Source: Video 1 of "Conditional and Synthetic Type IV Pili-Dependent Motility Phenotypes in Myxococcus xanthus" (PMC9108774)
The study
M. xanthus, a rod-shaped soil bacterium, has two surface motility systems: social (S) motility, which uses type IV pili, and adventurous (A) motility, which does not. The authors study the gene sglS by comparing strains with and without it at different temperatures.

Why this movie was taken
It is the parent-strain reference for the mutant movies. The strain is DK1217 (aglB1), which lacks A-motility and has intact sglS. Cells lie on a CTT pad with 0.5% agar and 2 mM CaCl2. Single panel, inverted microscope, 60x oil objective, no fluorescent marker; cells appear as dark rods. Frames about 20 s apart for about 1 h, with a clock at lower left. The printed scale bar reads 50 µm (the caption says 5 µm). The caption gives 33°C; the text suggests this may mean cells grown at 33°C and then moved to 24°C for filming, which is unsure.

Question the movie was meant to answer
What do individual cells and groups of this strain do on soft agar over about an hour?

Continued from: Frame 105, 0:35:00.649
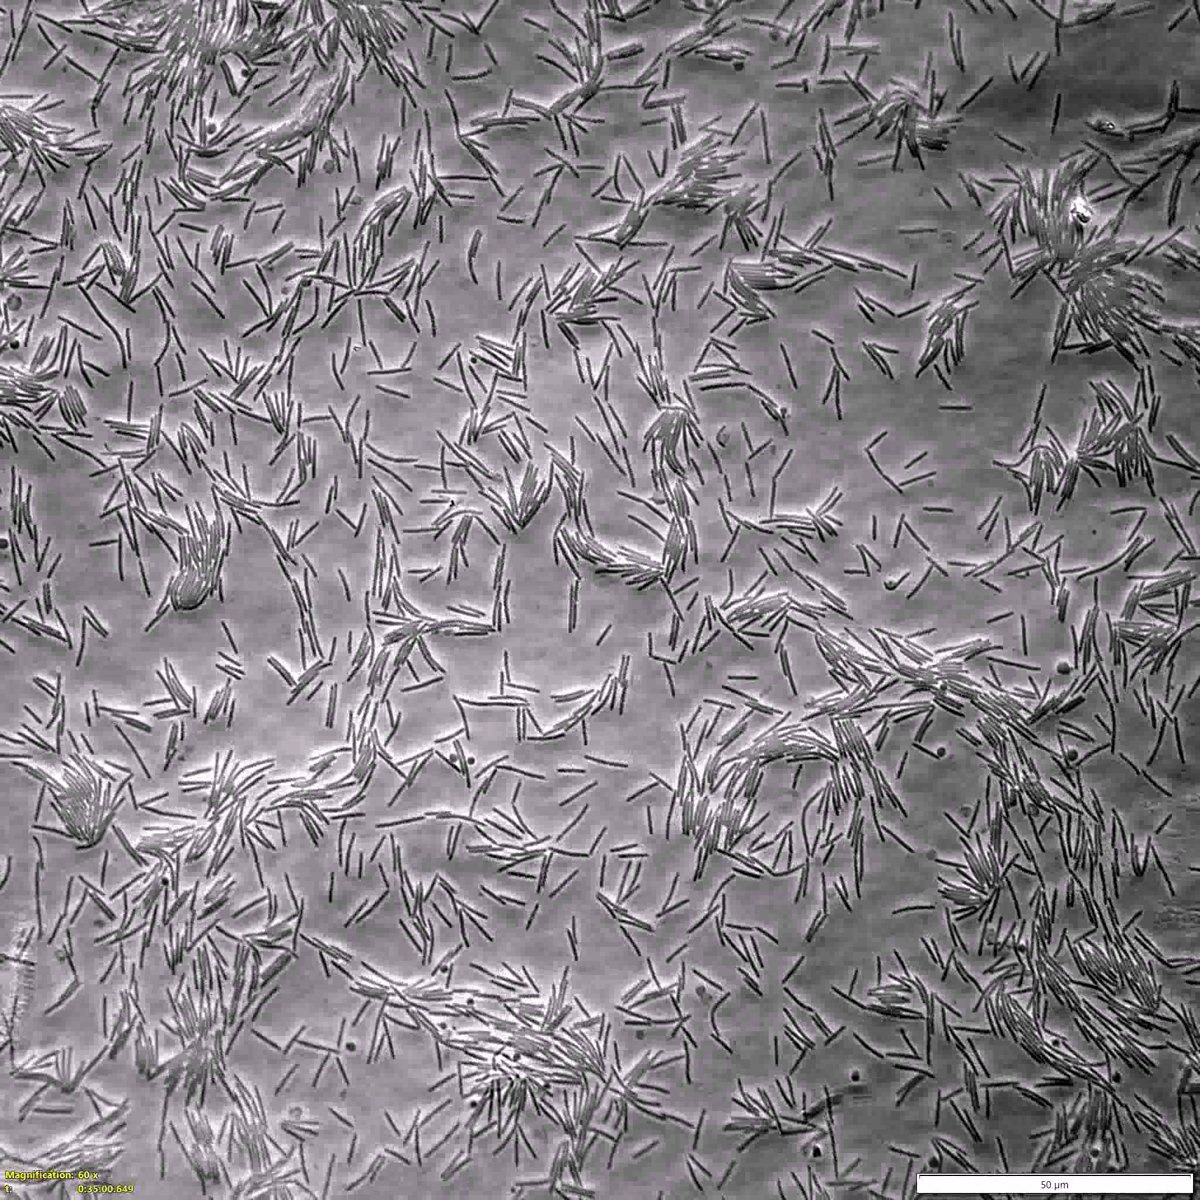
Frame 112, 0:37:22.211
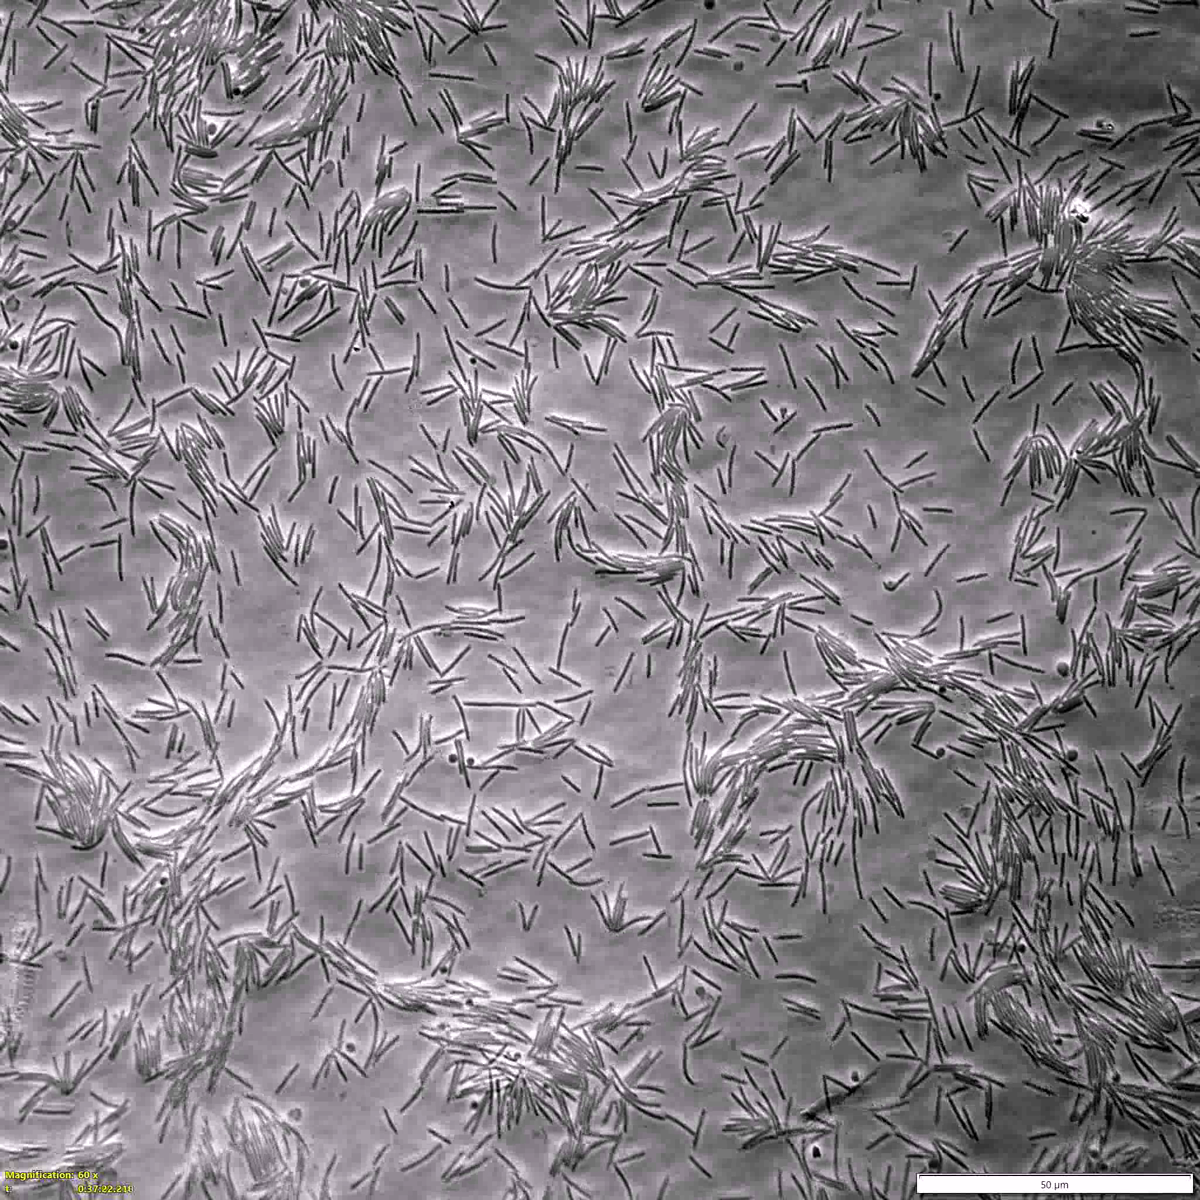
The cells are turning compact bundles into links between groups, including one that had seemed anchored. The pointed bundle at mid-left has lost its fixed tip and drawn out into a slender curved column reaching several cell lengths further down, so whatever held it, probably adhesion, was reversible. The dense, tapering bundle in the upper middle has likewise stretched into a slanting stream that meets the raft below, and a detached raft left of the bright body is now joined to that cluster by a curved file.

Below the crescent, rods have lined up into a new, loose upright link toward the large arch, while the crescent's left arm has thinned. The break in the lower-left column has closed as the sideways stream swung into a slant. Abandoned routes can therefore be refilled within about two minutes, perhaps because exopolysaccharide remains there, or because nearby cells soon come within pilus reach.

Near the paired round bodies, an end-to-end file dispersed while a long rod beside it stayed put.

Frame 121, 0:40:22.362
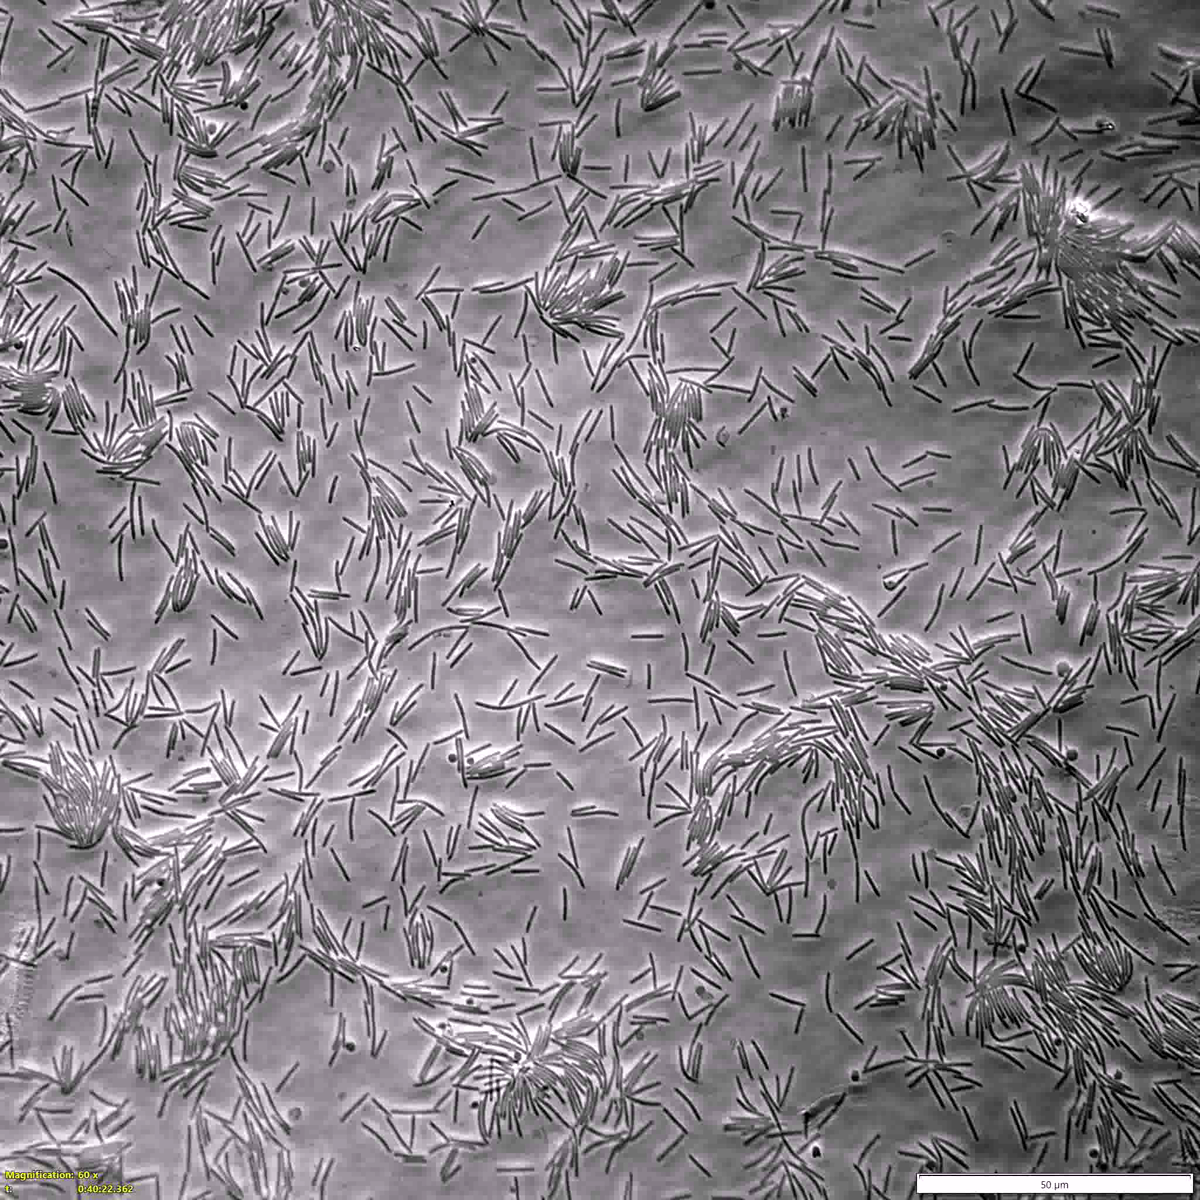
The cells have rerouted traffic through the centre, remaking one link while giving up another. Within about two minutes, rods from the fan above the crescent lined up into a curved file down to its left arm, closing the hook that had broken earlier. The crescent then frayed into loosely angled rods, so renewed supply did not hold it together. At the column's base, rods strung out diagonally toward the large arch, where a thick curved band replaced looser files, while the upright link below the crescent thinned. Some column cells probably left this way, pulled by pili gripping rods ahead or exopolysaccharide, but I cannot follow single cells throughout.

Elsewhere, gains and losses are mixed. Beside the stationary bright body, two dense rafts have closed the gap between them and fused into one packed, curved raft over 30 µm long, the largest compact group here; adhesion, material on the body or simple obstruction could each hold cells there. In contrast, the slanting lower-left column has split into short rafts, and the slender mid-left column has shrunk to a small tapered bundle. The upper-middle bundle keeps its fan-shaped core although its slanting outer streams thinned, perhaps because side adhesion holds the core while exposed cells leave.

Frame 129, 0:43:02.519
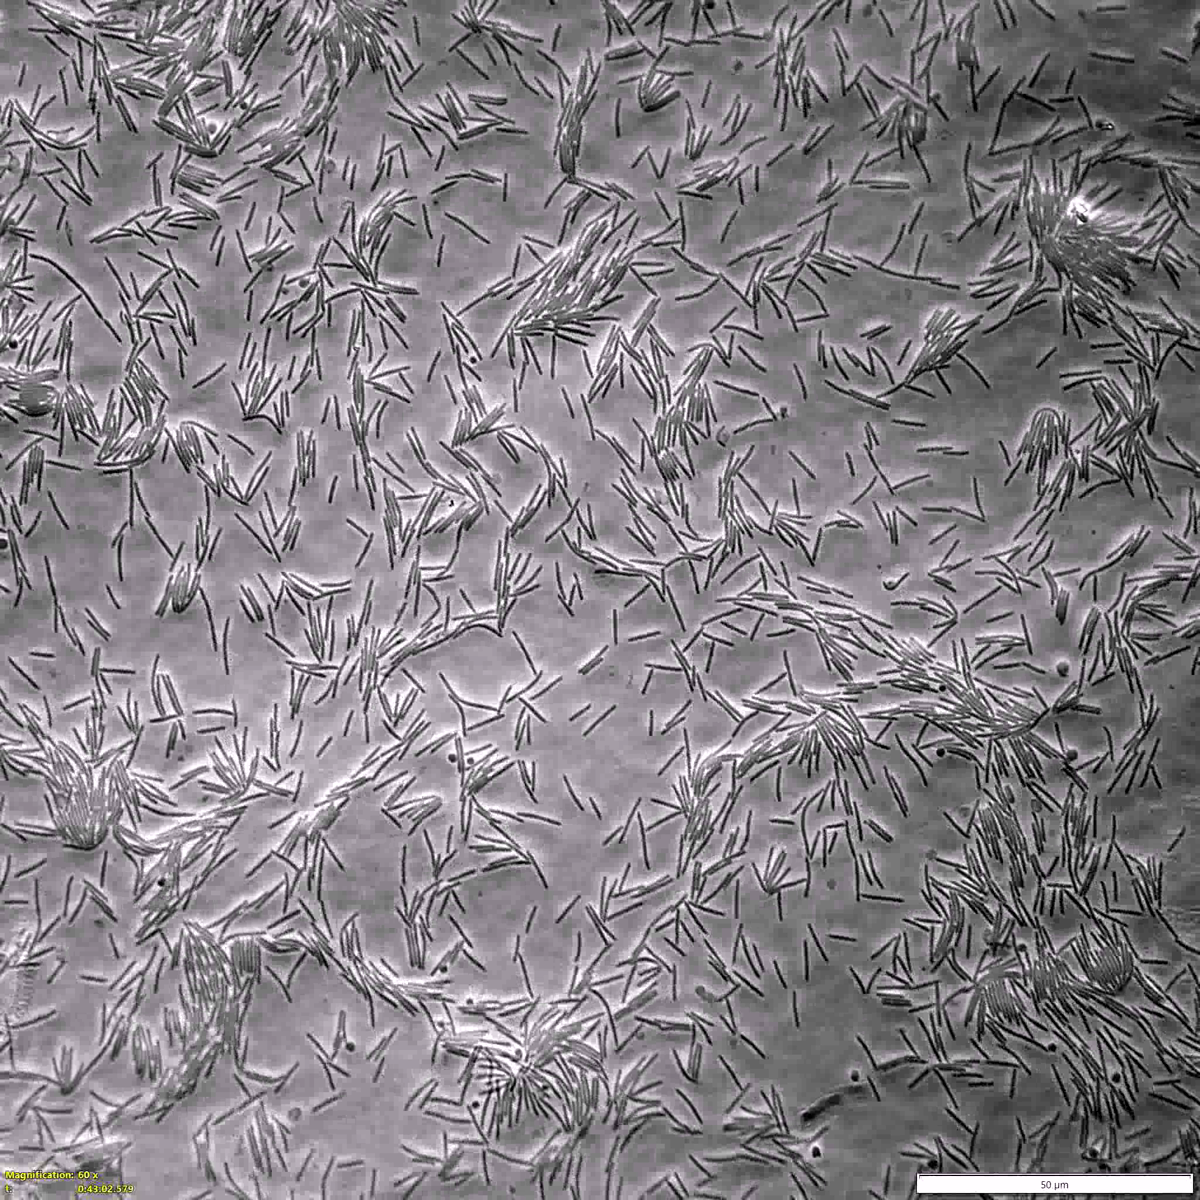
The cells are turning scattered neighbours into new links, and an apparently stable bundle has changed shape. Above the paired round bodies, rods gathered along a slant and joined an upright file within about a minute; this bent stream then kept its corner for the rest of the interval. Later, rods below the large arch's left foot lined up diagonally toward the dense lower clump, while others formed a slanting stream down-left from the round bodies. Pili pulling on successive neighbours or exopolysaccharide could join these groups, with side contact setting their angles.

The upper-middle fan has drawn out into a broad, slanting bundle, so if adhesion held its core, as I suggested, that hold was temporary. The frayed crescent has pulled in again, now with a different right arm, while the column above it has loosened. The large arch's right limb has splayed into a fan. Cells therefore repeatedly rebuild similar links, but not necessarily with the same members.

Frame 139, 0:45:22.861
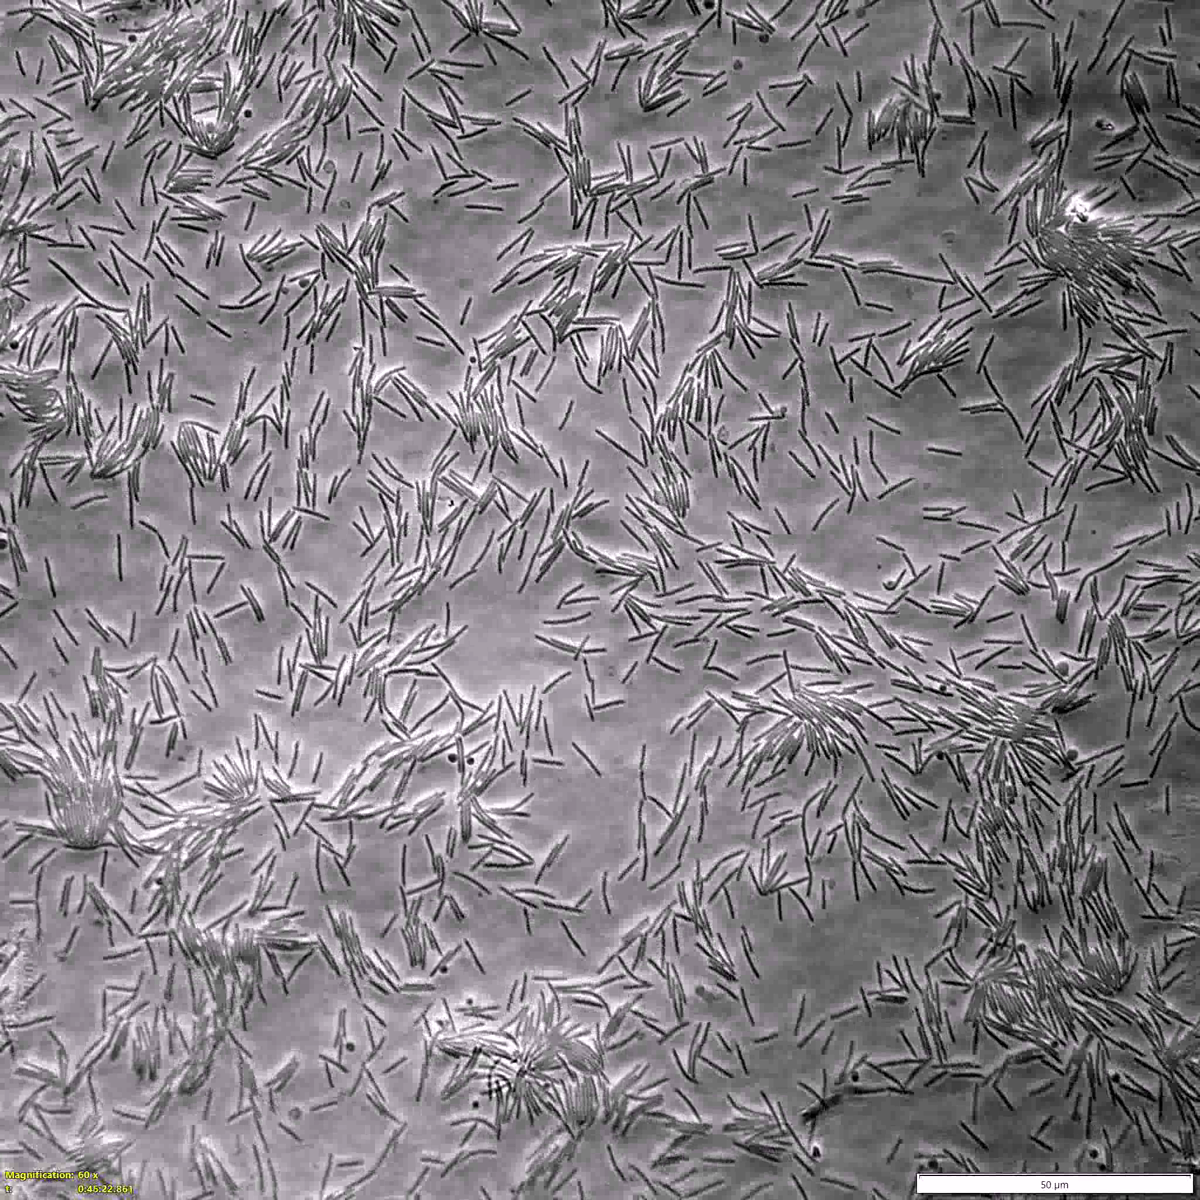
The cells are draining a large bundle into a new group, so its members behave as a travelling stream rather than one fixed raft. Over about a minute, rods at the lower tip of the broad, slanting upper-middle bundle strung out past a small stationary round body, then packed side by side into an upright raft. The raft then held while the bundle behind it thinned and broke into blocks. Pili probably pull leading cells onto rods or exopolysaccharide ahead, and arrivals stall and align where they meet others, though some of the raft came from nearby scattered rods.

The crescent has opened: its right arm dispersed and its base straightened into a diagonal stream running into the band that feeds the large arch, so the same place now passes cells onward instead of curving them back.

Supply elsewhere has failed. The arch's left limb has thinned to loose rods beside a denser fan, the bent stream above the paired round bodies has lost its corner, and the lower-left column has loosened.

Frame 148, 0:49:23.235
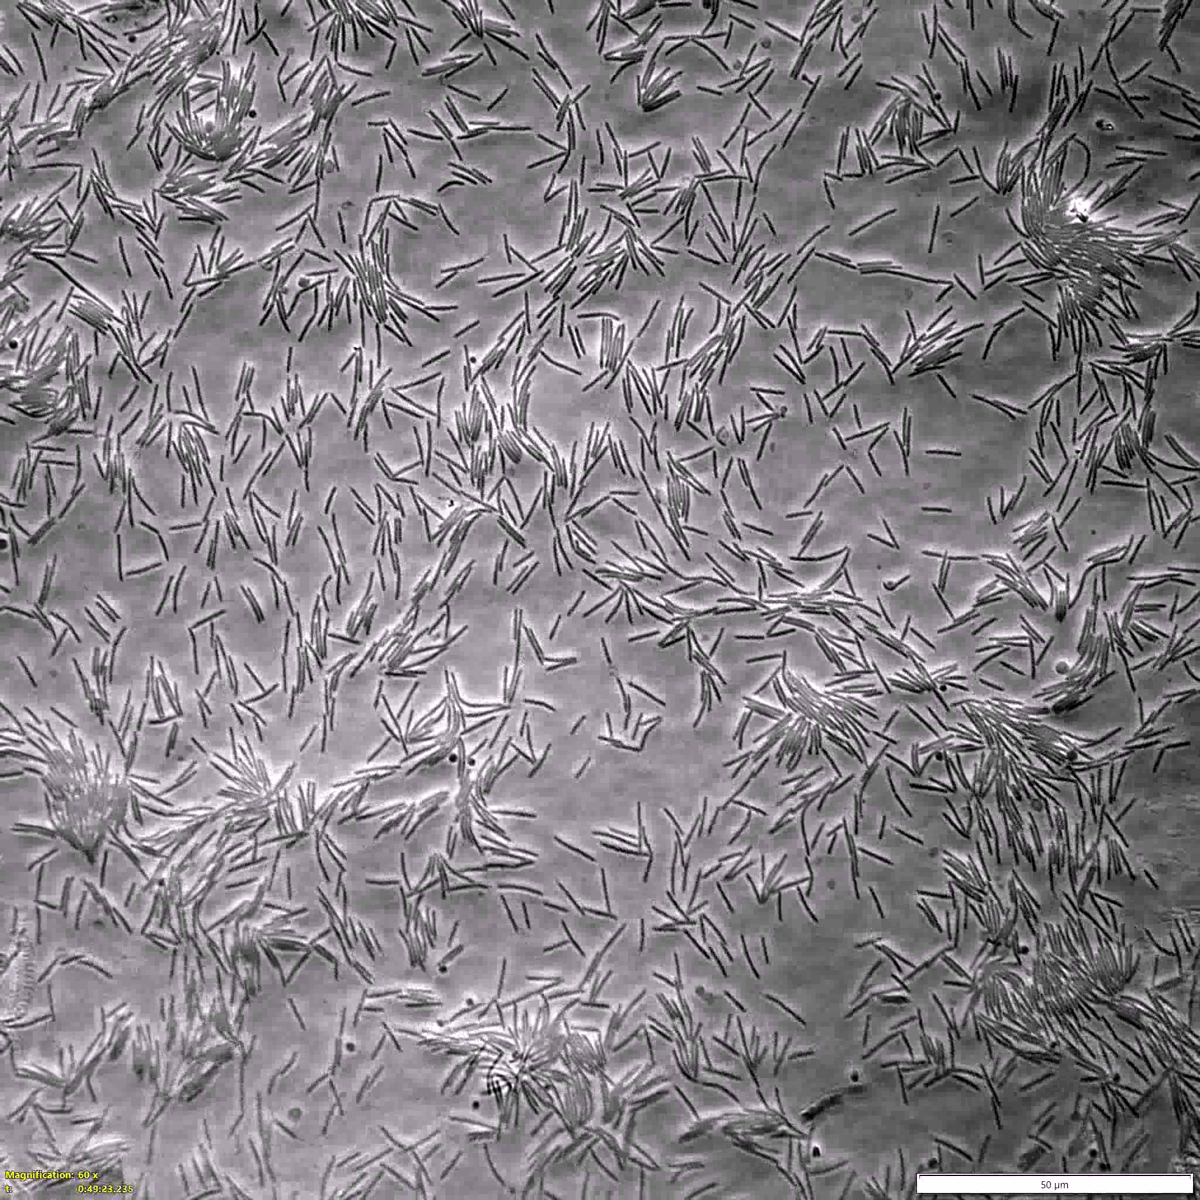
The cells have carried the travelling stream onward, so the upright raft was another brief stop. The raft shifted down roughly a cell length and broke into staggered blocks. Below it, rods first gathered into small, differently angled rafts; then, late in the interval, they lined up into a slanting file about 30 µm long running down and left. Pili probably pulled rods onto neighbours or exopolysaccharide, with side contact aligning them; I cannot tell whether raft members themselves joined the file.

Other groups formed at the same pace. The crossed rods at upper left closed into a dense bundle with a curved tail, and loose rods beside the right-hand round body packed into a smooth, curved band. In contrast, a small raft with a rod across its ends scarcely moved, and the arch at far left loosened. The diagonal stream toward the large arch thinned into a narrower path but kept its course, so some routes outlast the groups that feed them.

